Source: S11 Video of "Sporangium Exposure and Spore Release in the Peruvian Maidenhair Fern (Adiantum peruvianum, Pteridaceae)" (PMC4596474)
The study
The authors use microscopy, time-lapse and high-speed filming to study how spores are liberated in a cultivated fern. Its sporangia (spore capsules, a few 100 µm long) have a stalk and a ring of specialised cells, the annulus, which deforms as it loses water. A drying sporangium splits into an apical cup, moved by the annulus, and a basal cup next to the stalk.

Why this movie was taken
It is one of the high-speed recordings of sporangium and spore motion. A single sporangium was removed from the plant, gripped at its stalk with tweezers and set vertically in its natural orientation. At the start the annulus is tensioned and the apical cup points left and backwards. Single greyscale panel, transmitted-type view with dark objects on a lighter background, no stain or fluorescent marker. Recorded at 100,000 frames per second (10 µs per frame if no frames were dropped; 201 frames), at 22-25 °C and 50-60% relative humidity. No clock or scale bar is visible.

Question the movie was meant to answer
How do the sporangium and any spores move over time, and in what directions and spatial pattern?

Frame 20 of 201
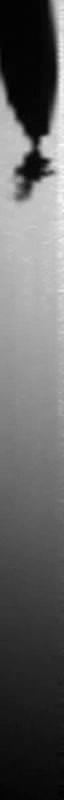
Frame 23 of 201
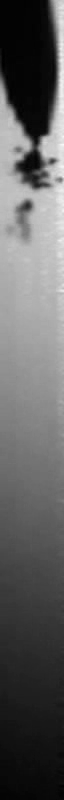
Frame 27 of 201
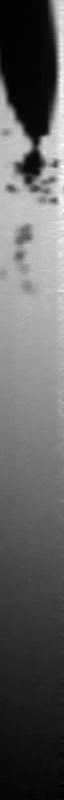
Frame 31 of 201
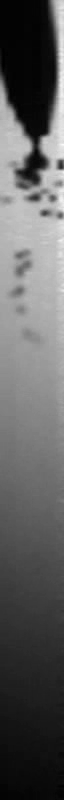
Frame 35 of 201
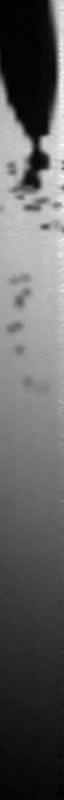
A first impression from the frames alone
Fast spore speeds match a rigid swinging arm, with speed set by distance from the hinge. The notes leave the twofold speed spread to cup position or collisions. The cup turns about 45 degrees in about 20 µs, roughly 0.4 radian per frame. Multiplied by an arm of about half to slightly more than one capsule length, this predicts about 0.2-0.5 capsule length per frame, which is the measured range from hindmost to leader. The visible stream members also form a graded series of speeds. Simple arm geometry could therefore explain the spread without collisions: tip spores lead, hinge-side spores trail. The nearly vertical stream also fits release while the arm was still close to horizontal, before the swing finished. The hinge position is only estimated from a silhouette.

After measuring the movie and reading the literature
Why fern spores leave at different speeds
Nine spores or small groups thrown from one fern capsule left over a twofold range of speeds, but tracing them back did not show that distance along a stiff swinging arm sets each speed, and the one other film that could be tested did not show the pattern either.

The rigid-arm rule fails the tests it most needs. About the visible hinge the nine stream objects would need angular speeds from 0.5 to 2.5 radian per frame at the same moment, and eight of nine need more than the fastest swing measured (0.52). In the only other movie that could be tested, S9, the trend has the wrong sign (eight spores, r about -0.4 to -0.5, not significant). Whether launch is tangential cannot be decided, because the answer changes with the drag correction.

What is seen is real. When the annulus lets go, the apical cup throws a narrow stream downward. Nine objects move at 6.0-11.8 pixels per frame, a twofold range, eight within 10° of vertical. The cup edge swings 42-67° over three frames, peaking at 0.33-0.52 radian per frame depending on where the hidden hinge is placed. Swing times cup length has the right size, so the reader's arithmetic holds roughly. It is a permissive check, and the two leaders are still 15-30% faster than the fastest measured cup edge.

The graded stream is no evidence. In flight the fast are always ahead: with launch heights shuffled, order still follows speed at 0.98.

Traced back, the objects share a height near frame 17, so launch was nearly simultaneous. Slow ones do start nearer the capsule (r about -0.7, n = 9, rank p 0.02-0.09), which suits the idea. But the fitted hinge lies outside the capsule, one far-out object is slow, and dropping one or both of the extreme tracks weakens the trend.

A control matters here. Spores shaken from the basal cup ride no arm, yet six clean tracks in the same movie also differ about twofold, 1.5-3.4 pixels per frame. S10 spores tracing back to the basal side differ about threefold. A twofold spread therefore does not call for arm geometry.

The source paper shows this movie in Fig 7C, names the throwing arm, mentions different flight velocities and says the annulus is more than one throwing arm; it never compares speed with launch position (Figs 2 and 8). The nearest paper opened is that one; a Cardamine study shows adhesion can set launch spread in another plant. I found no such test in ferns.

My reading, untested as a mechanism: swing sets the scale of the apical stream, while bending, recoil, depth and letting-go set individual speeds. The base visibly shifts during the throw. Counts are one ejection with nine objects and one with eight, so nothing is claimed for the species. Marked spores filmed in two views would settle it.

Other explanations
1. Rigid arm, speed = angular speed x radius (the reader's claim): sole cause about 10%, one contributor about 45%. For: slow members trace back nearer the capsule (a, b, c at x 30-34) and faster ones farther left (x 16-26); r about -0.70, n = 9, rank p 0.02-0.09 for release at frames 17-18, bootstrap 95% -0.98 to -0.07. Against: best-fit hinge x 53-57 (16-84% interval 49-73), outside the capsule's edge at 47-49; with the hinge at 36 the required angular speed at frame 18 runs from 0.5 to 2.5 rad/frame, and 8 of 9 objects need more than the 0.52 peak. Object d traces back to x 20 yet flies at only 7.5. Three of three reduced subsets without h, i or both lose or nearly lose significance (p 0.04-0.26). S9 is the wrong sign.
2. Graded stream is sorting in flight (about 95% for that part of the claim). With launch heights shuffled, order 20 frames later still correlates 0.98 with speed.
3. Staggered release or adhesion, contributor about 35%. For: in S7 a few spores leave at 20-30 µs and most at 40-50 µs. Against: near-common origin in S11.
4. Collisions or clumps, contributor about 20%. Blobs separate after launch; contacts unresolved, so not excluded.
5. Projection, contributor about 30%. The paper says the cup points backwards and leaders are blurred. It can distort radii but not the vertical speed mismatch at the tip.
6. Drag: too weak, time constant about 300-400 frames for most tracks.

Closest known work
Nearest: PMC4596474 (source, opened). Same: this movie, throwing-arm catapult, spread of flight speeds. Differs: no launch-position or radius test.
PMC4959704 (review, opened at passages): this fern as a 'cavitation coiling catapult', 2.4 ± 1 m/s, peak 5.0; Polypodium aureum 10 m/s. The passages read give no speed gradient within a cup.
PMC4930488 (Cardamine hirsuta explosive fruit, opened at passages): seeds stick to a moving valve and release when adhesion breaks, which explains the launch spread; a different plant, supporting rival 3 as a type of mechanism.
Noblin 2012 and King 1944 were not reachable; known only through these papers (a check failed). Seven searches found no such test in ferns.
Left as new: only the back-projection of one stream (9 objects, near-common origin, weak speed-position trend). No mechanism is new.

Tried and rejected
Rigid-rotation least squares with lateral and vertical velocity together: angular speed 0.25-0.30 rad/frame at frames 17-18 explains about half of the vertical variance for all nine (0.54-0.56), about a third in the subset without b and h.
Tangency: lateral speed against height gives r about 0.6 without drag and -0.2 to 0.1 with drag at frames 17-18. Undecided.
S10: 14 tracks; speed against distance from the sporangium at frame 7 gives r = 0.83, but this is after launch and is the sorting effect again, so not used; vertical speed against x is negative (-0.61 to -0.70), driven by basal-side spores.
S11 basal control: 15 tracks found; several slow ones are near the frame edge or short, so only six were used.
Caveats: identities in the stream assigned by eye from peak lists; peaks quantised to about 1 px; one view.

